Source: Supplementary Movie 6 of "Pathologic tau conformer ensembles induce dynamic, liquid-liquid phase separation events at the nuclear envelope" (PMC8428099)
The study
The authors add brain extracts from aged mice, either transgenic for human P301L mutant tau or non-transgenic, to cultured human cells that make a fluorescently tagged tau, and use live imaging to ask how the tagged tau and the cells behave afterwards.

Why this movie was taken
It is a control. The cells are a clonal HEK293-derived line (DS1) stably expressing the four-repeat domain of human tau, with two disease mutations, fused to YFP (4RD-YFP). They received S1 brain fractions from aged non-transgenic mice, which contain no seed-competent tau. It accompanies movies of the same line given fractions from P301L transgenic mice. Single panel, confocal, shown in greyscale; brightness is taken to be the tau-YFP signal, as no other marker is mentioned. One frame every 10 min, 75 frames; the printed clock (hours:minutes) runs from 00:00 to 12:20. Scale bar 10 µm. The methods describe live imaging at 6 days after seeding.

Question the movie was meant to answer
Over about 12 h, how is tau-YFP distributed within and between cells that received the control extract, and does that distribution change?

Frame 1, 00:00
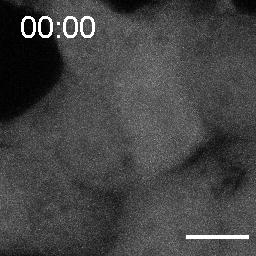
These HEK293-derived cells carry a built-in sensor for tau misfolding: the four-repeat domain of tau, made more aggregation-prone by two disease mutations and tagged with YFP. This domain contains the segments that bind microtubules and also those that stack into amyloid filaments. Without a template, the fragment normally stays soluble and spreads through the cell. In other work, seed-competent tau that reaches the cytosol recruits these monomers, so diffuse fluorescence collapses into bright inclusions. Fragments of these can seed further growth and pass to daughter cells or neighbours. Here the extract came from non-transgenic mice and lacks such seeds, so the movie asks whether brain material, long culture or imaging alone can trigger that conversion.

At the start, tau-YFP appears soluble. It fills the closely packed cells as an even haze, with no bright foci or filaments even in the close-up, although the grainy signal could hide very small assemblies. The cells abut along dim seams, and signal-free gaps probably mark uncovered substrate. One central cell is modestly brighter than its neighbours, probably through higher expression or greater thickness in the focal plane. Nuclei do not stand out clearly, perhaps because this small fusion protein also enters them.

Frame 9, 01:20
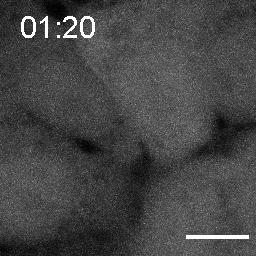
The left-hand cells rearrange, while their tau-YFP stays soluble. The large gap beside the layer widens by about 3 µm until 00:40. The adjoining left cell then moves into it as a body: its free edge advances roughly 10 µm in 40 min, and the slightly brighter rounded zone at its centre, perhaps the nucleus, shifts several micrometres the same way. By 01:20 labelled cytoplasm fills the visible part of the former gap, though some of the space may simply have shifted out of view. Movement of the whole cell fits crawling, probably driven by actin protrusion at the free edge, or pushing from neighbours, better than the spreading of a thin edge alone. The brighter central cell's upper part leans about 5 µm toward this neighbour while its lower tip hardly moves, and narrow clefts open or deepen at nearby cell junctions. These unequal local changes argue against simple stage drift.

As the cells change shape, the sensor moves with their cytoplasm as an even haze. No persistent bright focus forms and no cell's diffuse signal is visibly depleted, as recruitment into inclusions would predict. So far, cell movement and exposure to non-transgenic brain extract have not triggered visible tau assembly.

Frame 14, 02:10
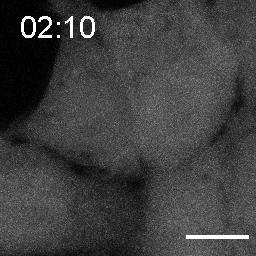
The cell layer loosens at several junctions and a free space opens at one edge, while tau-YFP stays soluble. A signal-free space appears beside the left-hand cell by 01:40 and enlarges steadily, its edge moving about 7 µm in 30 min. A second space enters above the group by 02:00. The bordering cell's margin is smooth and concave, as expected when actomyosin tension pulls a free edge between adhesion sites, so contraction or lost adhesion is likely. A fluid-filled pocket or an unlabelled body pushing in could look similar. Such a pocket does seem to form briefly at the base of the central pair: a round space 3–4 µm across opens there at 01:40 and has collapsed to a slit 10 min later. The left cell and its brighter neighbour shift away from the larger opening together, while the lower-right cell barely moves, which argues against stage drift. The spreading seen earlier therefore did not leave a stable, gap-free layer.

The contrast between these two cells softens, more plausibly through altered thickness or overlap than tau transfer. Even in cells under this deformation, the sensor remains a diffuse haze without persistent foci, so mechanical rearrangement has not visibly triggered assembly.

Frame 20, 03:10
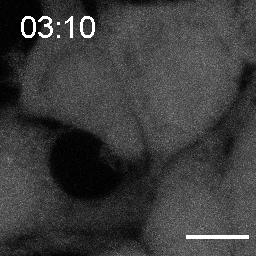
The cell layer keeps remodelling: one opening shrinks as another forms, and tau-YFP stays soluble. The lower-left cell meets its upper neighbour along part of their seam by 02:30, while the left-hand gap hardly changes size until 02:50. Faintly labelled material then enters that gap, perhaps thin protrusions or a cell edge rising into focus, and by 03:10 the left cell's edge has advanced about 6 µm and the visible gap has roughly halved. The earlier retreat was therefore reversible.

The remaining cleft between these cells opens abruptly: a thin slit at 02:50 becomes an elongated gap at 03:00 and a rounded space about 11 µm wide at 03:10. It bulges into the lower cell, so pressurised fluid between the cells looks likelier than slow spreading or contraction alone. A large vacuole or an unlabelled rounded body remains possible. This strengthens the fluid-pocket alternative for the earlier gap too.

Tau-YFP is excluded from the space but does not concentrate at its rim. The bordering cells keep their even haze without persistent foci, so even this rapid deformation triggers no visible aggregation.

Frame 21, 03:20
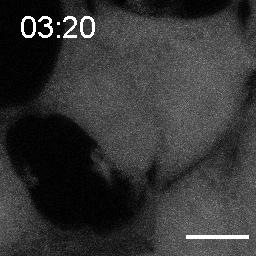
The cells lose contact rapidly while tau-YFP stays soluble. In 10 min the new pocket more than doubles in area and lengthens to roughly 25 µm, opening along the seam between the upper and lower cells. Labelled tufts project from opposite rims at its waist, probably protrusions or remnants of a stretched adhesive contact. The spaces above and to the left of the central pair also enlarge, and the pair shifts downward by about 2–3 µm.

Losses of contact on several sides make local fluid pressure less convincing as the sole cause than I suggested; actomyosin contraction with weakening adhesion now fits at least as well. A focus shift toward the domed cell tops could exaggerate the gaps, although the lower-right seam stays narrow.

The tufts are no brighter than cytoplasm, so they look like thin cell material rather than tau inclusions. The cell bodies remain evenly labelled, without foci, through this abrupt detachment.

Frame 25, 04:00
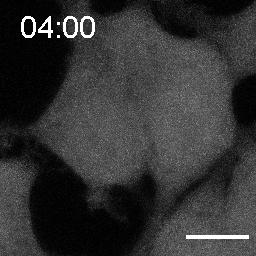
The cells keep exchanging contacts while tau-YFP stays soluble. Tufts on opposite sides of the pocket extend and meet by 03:30 as a thin labelled bridge, which shifts and then breaks up by 03:50. Since they lengthened after the gap opened, they are more likely active, actin-driven protrusions than the stretched contact remnants I offered as an alternative. The lower-left cell then advances and nearly closes the upper part of the pocket. The lower part expands fastest between 03:50 and 04:00, as the dim cell material below it withdraws or leaves focus.

The brighter central cell also loses contact on its right, where a rounded gap about 8 µm long opens after 03:40, while the seam within the central pair holds. Closure beside opening fits local protrusion and contraction better than a uniform focus change, although fluid redistribution between cells could contribute.

The protrusions carry only faint signal, and the cell bodies show no persistent foci or depletion.

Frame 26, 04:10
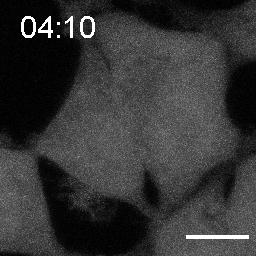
The cells are closing the lower pocket from several sides while tau-YFP stays soluble. In 10 min the lower-left cell advances about 3 µm and restores contact with the upper cell at the pocket's top corner. The upper cell fills the pocket's roof and joins labelled material near the base of the central pair's seam, pinching off a remnant about 6 µm long. Cell material also reappears along the pocket's floor, so the recent enlargement was short-lived. The frayed, faint projection from the upper cell broadens, fitting ruffling or thin protrusions that probably pull the edge forward.

The central pair also narrows slightly as the gaps on both its sides press inward. Narrowing with downward extension suggests a shape change, through tension or squeezing by fluid, rather than simple drift; a small focus change could add to it.

The faint dim patches now visible inside the pair may be organelles excluding tau-YFP. No bright foci accompany them, so these look unlike inclusions.

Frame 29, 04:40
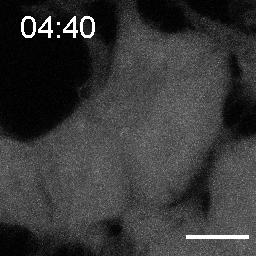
The left cell of the central pair moves into the pocket and restores contact with its lower-left neighbour, while tau-YFP stays soluble. Most of the closure takes 10 min: by 04:20 its lower edge has advanced about 7 µm, leaving only a slit along the seam, which then fades. The frayed projections seen at 04:10 occupied this same space, so they probably led the advance, although escaping fluid could have let the cell body expand.

As this cell fills in below, its upper part beside the large left gap narrows to a dim strip, suggesting it is shifting its volume downward rather than simply spreading. Sealing is imperfect: the pocket's remnant widens to about 8 µm at 04:30, then shrinks to 2–3 µm. Free space also appears beneath the lower-left cell. A wider view of this culture (Supplementary Movie 3) shows that space already open at 04:10 and expanding, so the cells partly displace the opening rather than simply closing it. The cleft beside the lower-right cell changes shape.

The newly filled area carries the same even haze as the cell body, without foci, as expected of freely diffusing tau-YFP.

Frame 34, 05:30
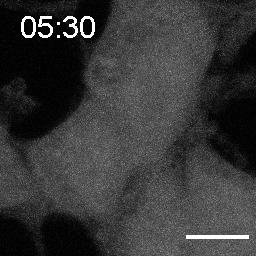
The cells seal one junction while contacts loosen on either side, and tau-YFP stays soluble. The cleft where the brighter central cell meets its lower and lower-right neighbours narrows to a thin Y-shaped slit by 05:10, then largely fills with dim labelled material. Gradual closure from several sides suggests the cells are spreading and rebuilding adhesion, perhaps as fluid drains away.

Meanwhile, the gap to the right of the central cell expands, mainly after 05:00, as the lower-right cell's upper edge slopes away. Rounded spaces also enlarge beneath the lower-left cell. Contraction or redistributed fluid could link these changes. Frayed material reaches into the left-hand gap and forms a faint cluster about 5 µm across, probably ruffles or protrusions whose base lies out of focus. The seam within the central pair fades, more likely through overlap than fusion.

The faint cluster is dimmer than cytoplasm, so it is not a tau inclusion. At 05:30 a faint ring about 5 µm across shows at the pair's left margin; its rim is no brighter than the nearby cell bodies, so a membrane fold or vesicle seen in section is likelier than assembled tau. The cell bodies show no persistent foci.

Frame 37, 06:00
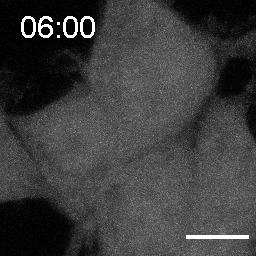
The lower-right cell reverses its retreat and spreads into the gap beside the brighter central cell, while tau-YFP stays soluble. Dim material covers the space first, with the fastest advance (about 5 µm) between 05:40 and 05:50, then brightens toward cell-body level by 06:00. This order suggests a thin, probably actin-driven leading region followed by thicker cytoplasm, though cell material rising into focus could contribute. Only a rounded remnant about 5–6 µm wide and a space farther right stay open.

The central cell's upper-right shoulder meanwhile withdraws, opening a new gap above it, and its left partner advances about 4 µm into the left-hand gap. Below the pair, the thin labelled strand between two spaces shifts right by roughly 6 µm: one space grows as the other nearly closes. Shifting fluid pressure or unequal tension would fit.

The faint ring at the pair's margin is already gone by 05:40, unlike a stable inclusion. The newly filled regions carry an even haze without persistent foci, so visible tau assembly is still absent at six hours.

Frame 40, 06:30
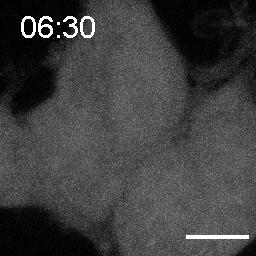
The central pair shifts its mass leftward while the lower-right cell follows behind it, and tau-YFP stays soluble. The brighter cell's right margin retreats about 4–5 µm and its left neighbour's free edge advances a similar distance. The left gap first deepens, then narrows after 06:10 as tufted cell material reaches into it, leaving an enclosed pocket. This order fits protrusions leading the cell body, probably with contraction at the opposite margin. The rounded space on the right meanwhile shrinks steadily to a thin cleft as the lower-right cell spreads, so that seal is nearly complete.

The space above the brighter cell's shoulder and the one beneath the lower-left cell enlarge, so this is not simply stage drift. A dim seam reappears within the pair, supporting overlap rather than fusion as the reason it faded earlier. The cleft between the lower cells also closes, then partly reopens.

No persistent foci or depletion of the haze accompany these contact changes.

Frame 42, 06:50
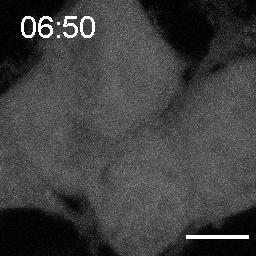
The left cell of the central pair finishes closing the enclosed pocket, and the pair and the lower-right cell shift together, while tau-YFP stays soluble. By 06:40 the left cell's edge has advanced about 4–5 µm into space previously occupied by frayed material. It then slows, fitting protrusions that lead and cytoplasm that follows.

The lower-right cell's upper edge advances about 3 µm while its lower edge withdraws by up to 6 µm, leaving a widening free space behind it. Its boundary with the brighter cell moves about 3 µm the same way, so this cell follows the pair rather than closing on it. Advance in front with retreat behind suggests polarised crawling as a joined group, although tension from its neighbours could drag it. The lower-left cell's free edge barely moves, so stage drift cannot explain all of this. That differential movement probably strains their junction, where a dim patch at 06:40 becomes a small gap by 06:50. The brighter cell's lower end rounds and its seam with the lower-right cell lengthens.

Newly filled cytoplasm carries the same even haze, with no persistent foci.

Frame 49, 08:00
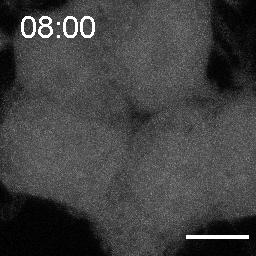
The cells exchange neighbours while tau-YFP stays soluble. The small gap beside the lower-left cell largely fills by 07:00. The left cell of the central pair then shows a rounded lower end, wedged between the two lower cells at 07:10–07:20. By 07:40 that wedge is no longer distinct, and the lower cells face each other along a long seam. By 08:00 all four cells meet around a small cleft. Withdrawal of the wedge as the lower-left cell spreads is likely, much like an epithelial neighbour exchange, although overlap or a focus change could hide part of it.

The pair also splays upward: its left cell advances about 4–5 µm outward, while the brighter cell's upper right margin swings out about 8 µm, mostly after 07:20, reversing its earlier retreat. Its lower tip rises several micrometres, so its volume is probably redistributed rather than increased. The lower-right cell's upper edge gives way after 07:40.

Even this extensive reshuffling leaves the haze even, without persistent foci, at eight hours.

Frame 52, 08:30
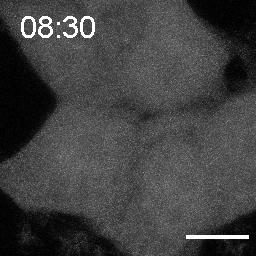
The two left-hand cells pull back from their free space while their tau-YFP stays soluble. The edge where they meet recedes by up to 4 µm by 08:10, pauses, then jumps roughly 5 µm between 08:20 and 08:30. The notch points along their seam, which shortens but holds. Its smooth, straightened sides suggest actomyosin tension, with adhesion to the substrate giving way in steps; fluid or an unlabelled body pushing in remains possible.

The brighter cell redistributes its volume: its upper right margin withdraws about 4 µm, while its lower flank bulges outward by 2–3 µm, squeezing the adjacent space to a rounded remnant. Its border with the lower-right cell becomes clearer. The four-cell cleft widens, then narrows again by 08:30, and the lower cells keep their shared seam, supporting the neighbour exchange proposed earlier.

Even beside the abrupt retreat, tau-YFP remains diffuse, without persistent foci or depletion.

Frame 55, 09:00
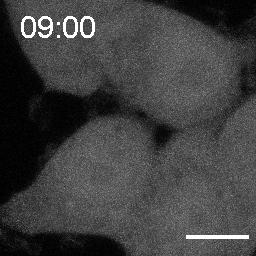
The two left-hand cells lose their shared junction while their tau-YFP stays soluble. The seam that resisted last time is still closed at 08:40. By 08:50 a pocket opens beside it, spanned by thin labelled strands, as the left cell's underside lifts about 3 µm. By 09:00 a cleft runs from the left-hand space to the four-cell meeting point. The brighter cell and the lower cells shift downward together by 2–3 µm, but the lower-left cell's top rounds and withdraws further, about 4–5 µm, while the left cell's lower end lags. Such unequal movement is more than drift and fits contractile tension overcoming weakened adhesion. The faint tufts are probably retraction fibres or new protrusions.

The brighter cell keeps contact with the lower-right group, where a seam suggests that the "lower-right cell" may be two overlapping cells.

Tau-YFP is not uniform within these cells. Rounded zones in the brighter and lower-left cells are about 25–35% brighter than the cytoplasm beside them, with a dimmer core about 15% below the surrounding zone. A nucleus filled with diffusible tau-YFP that is partly excluded from a nucleolus would look like this; other work infers that some monomeric tau enters the nucleus (PMC12934672). Greater thickness there could add to it. The zones are broad and smooth, unlike inclusions; no persistent foci appear after nine hours.

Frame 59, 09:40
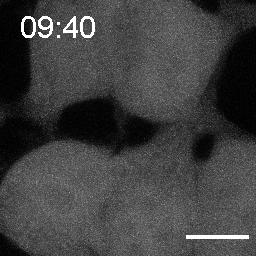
The two left-hand cells nearly rebuild their contact, then part again, while tau-YFP stays soluble. The left cell extends downward as the lower-left cell's top rises and, by 09:20, only a slit 1.5–2 µm wide separates them, with at most a point of contact. By 09:30 both rims have withdrawn, opening a domed pocket about 12 µm wide and 6 µm deep. Dim cell material still bridges its outer end, and by 09:40 a thin strand separates it from the old four-cell cleft. Renewed contraction on weak adhesions fits, though fluid trapped behind the bridge could help.

The lower-left cell then bulges into the free space on its left, becoming rounder between 09:30 and 09:40. On the brighter cell's other side, a large space appears over the same period. A notch in the lower-right group opens into an oval gap above a clear seam, supporting my suggestion of two cells.

The lower-left cell's brighter rounded zone and its dimmer core persist to 09:30, strengthening the reading of a nucleus with a nucleolus. Throughout, the cell bodies show no persistent foci.

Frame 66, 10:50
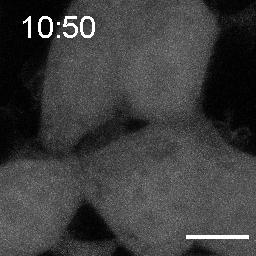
The left cell of the central pair crosses the pocket to rebuild its lower contact, while tau-YFP stays soluble. Its lower end advances about 7 µm by 09:50, spreading quickly behind what are probably actin-driven protrusions. The contact thins around 10:20–10:30, then firms by 10:50. Meanwhile its upper free edge retreats several micrometres, mainly after 10:20, suggesting that the cell moves volume downward and elongates.

The lower-left cell shifts outward as its right neighbour domes upward. Their shared seam unzips from below after 10:00, leaving a triangular gap about 7–8 µm wide with only a short contact above it. Tension on this junction is likely. The lower-right gap instead enlarges until 10:20, narrows to a slit, and seals by 10:40, while dim material beside the brighter cell withdraws, leaving a sharp free edge.

Faint ring-like material at the lower-right margin resembles ruffles or small blebs and is dimmer than cytoplasm, unlike inclusions. The cell bodies show no bright foci or depletion.

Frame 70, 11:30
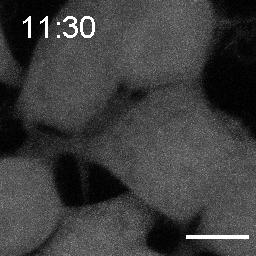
The lower cells rearrange around their junction while tau-YFP stays soluble. The domed cell and a cell entering from below move upward by several micrometres together with the central pair, whose boundary with the domed cell shifts about 6 µm. The lower-left cell's upper edge barely moves and its right flank withdraws about 2–4 µm, so drift alone cannot explain the separation; the cell left behind is probably pulled on by the moving group. The triangular gap extends into their former seam, leaving mainly dim material above it. Faint material entering the gap by 11:10 becomes a narrow strand by 11:30, probably a protrusion thinning into a tether under tension.

The left cell's lower end tapers by 11:10 as its contact with the lower-left cell opens. Frayed material then spreads into that opening, and the cell broadens outward by 11:30, again fitting protrusion ahead of cytoplasm. Another labelled cell reaches its left flank. A notch at the domed cell's base strengthens the two-cell reading of the lower-right group.

The strand and ruffles are dimmer than cytoplasm, and the cell bodies stay diffusely labelled without persistent foci at 11.5 hours.

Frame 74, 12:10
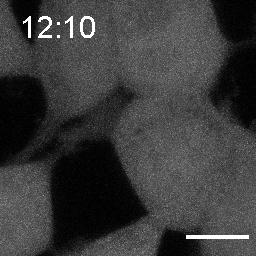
The cells around the triangular gap separate quickly while tau-YFP stays soluble. The gap barely grows until 11:50, then expands in 20 min to about 15 µm across. The bottom cell's upper edge withdraws and its seam with the lower-left cell opens, while the domed cell's flank steepens. The lower-left cell's margin moves little, so unequal contraction with adhesion failing seems likely. The strand dims before the gap expands and is gone by 12:00, fitting a tether that broke or was reabsorbed.

The left cell's earlier broadening is reversed: its outer margin retreats 4–5 µm and its lower end withdraws, leaving dim strips toward the lower-left cell, probably thin lamellae or retraction fibres. Its contact with the neighbour on its upper left instead lengthens, and the seam between the brighter and domed cells fades, probably through overlap.

A small dim spot in the domed cell may be a tau-excluding organelle. After 12 h, these cells show no bright foci or depleted haze, as expected without seeds, although submicroscopic assemblies cannot be excluded.

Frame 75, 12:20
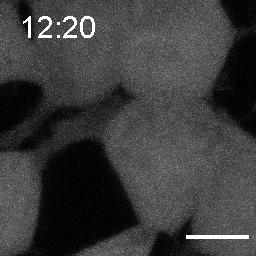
The lower-left cell pulls away from the base of the triangular gap while its neighbours rebuild the cell sheet above, and tau-YFP stays soluble. The lower-left cell's right flank withdraws about 1.5 µm at mid-height and 3 µm near the base. The domed cell's flank follows in the same direction by about 1.5 µm, so the gap keeps its width higher up and grows mainly at its base, where the bottom cell also recedes. The brighter cell's right margin hardly moves, so uniform drift does not explain this, and unequal contraction remains likely. Above the gap, the dim strips I called lamellae or retraction fibres merge into a broader, brighter band, while material fills the base of the large left space by roughly 5 µm. This favours spreading lamellae, though a cell edge rising into focus could contribute. A slit opening at the domed cell's base further supports two cells there.

The dim spot in the domed cell is no longer distinct, weakening my organelle reading. Over 12 h, tau-YFP moved with the cells, with no visible inclusions or depletion, as expected without seeds; this small field cannot exclude rare or submicroscopic assembly.

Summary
These HEK293-derived cells carry a soluble tau repeat-domain-YFP sensor. In other work, the parental DS1 line lacks aggregates, and inclusions in a seeded line derived from it are amyloid filaments (PMC11753436); the extract used here lacks seeds. At 00:00 the cells are closely packed and diffusely labelled. They then remodel their contacts throughout. The left-hand cell moves bodily into a free space by 01:20. Between 02:50 and 03:20 a junction opens into a large pocket. By 04:40 protrusions and advancing cell bodies close most of the part between the cells, while free space expands beneath them. The lower-right cell then spreads along the central pair and moves with it (05:30–06:50), and the cells appear to exchange neighbours by 08:00. From 08:00 the left-hand junction retreats; it parts by 09:00, nearly closes at 09:20 and parts again, and is rebuilt from 09:50. A second large gap opens below it after 11:50. Actin-driven protrusion, actomyosin contraction and changing adhesion probably drive these events, with fluid pressure and focus changes as possible contributors. Tau-YFP moves with the cells, and no persistent bright foci appear by 12:20.

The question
Tau-YFP stays diffuse within every visible cell, and its distribution changes mainly as the cells change shape, overlap or leave focus. Mean cell brightness does not fall, and small bright specks stay within noise. It is not perfectly even: around 09:00, broad zones that are probably nuclei are about 25–35% brighter than nearby cytoplasm. Faint protrusions and strands cross gaps, but none is brighter than the cell bodies. The contrast with P301L-seeded cells is plain: Supplementary Movies 7 and 8 show foci at least twice as bright as their surroundings, while one cell in Movie 7 stays diffuse. Visible aggregation therefore does not occur here, but the wider question is only partly covered. The field is about 40 µm wide; a partly overlapping view of the same culture, about 63 µm wide, also shows no inclusions over 5 h (Supplementary Movie 3). Small assemblies could still hide in noise, and exchange of soluble tau-YFP between equally labelled cells would be invisible.

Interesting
1. Junctions open abruptly while others close (02:50–04:40, 11:50–12:20). This could reflect unequal contractility on weak adhesions, or trapped fluid; a 3–4 µm pocket that appears at 01:40 and collapses within 10 min favours some role for fluid. The openings are clear; the cause is uncertain. Membrane and F-actin labels, z-stacks, a medium dye and myosin inhibition would separate these.

2. The sensor shows no microtubule pattern, although its repeats contain microtubule-binding segments. In other work the isolated repeat domain binds microtubules only weakly without its flanking regions (PMC7364478), so most of it may be unbound and able to enter nuclei. The brighter zones with a dimmer core at 08:40–09:30 fit nuclei with nucleoli. Confidence is moderate, because noise could hide filaments and thickness could raise the signal. Tubulin and DNA labels with photobleaching recovery could test both.

3. The sheet loosens in a step rather than gradually. Signal-free space rises from about 8% of the field at 00:00 to 16% at 03:10, jumps to 30% at 03:20, and then stays at about 17–34%. Cells may have lost adhesion, through illumination stress or another cause, or the focal plane may have shifted toward the cell tops. The step is clear, its meaning uncertain. Z-stacks, lower light doses and untreated wells would help.

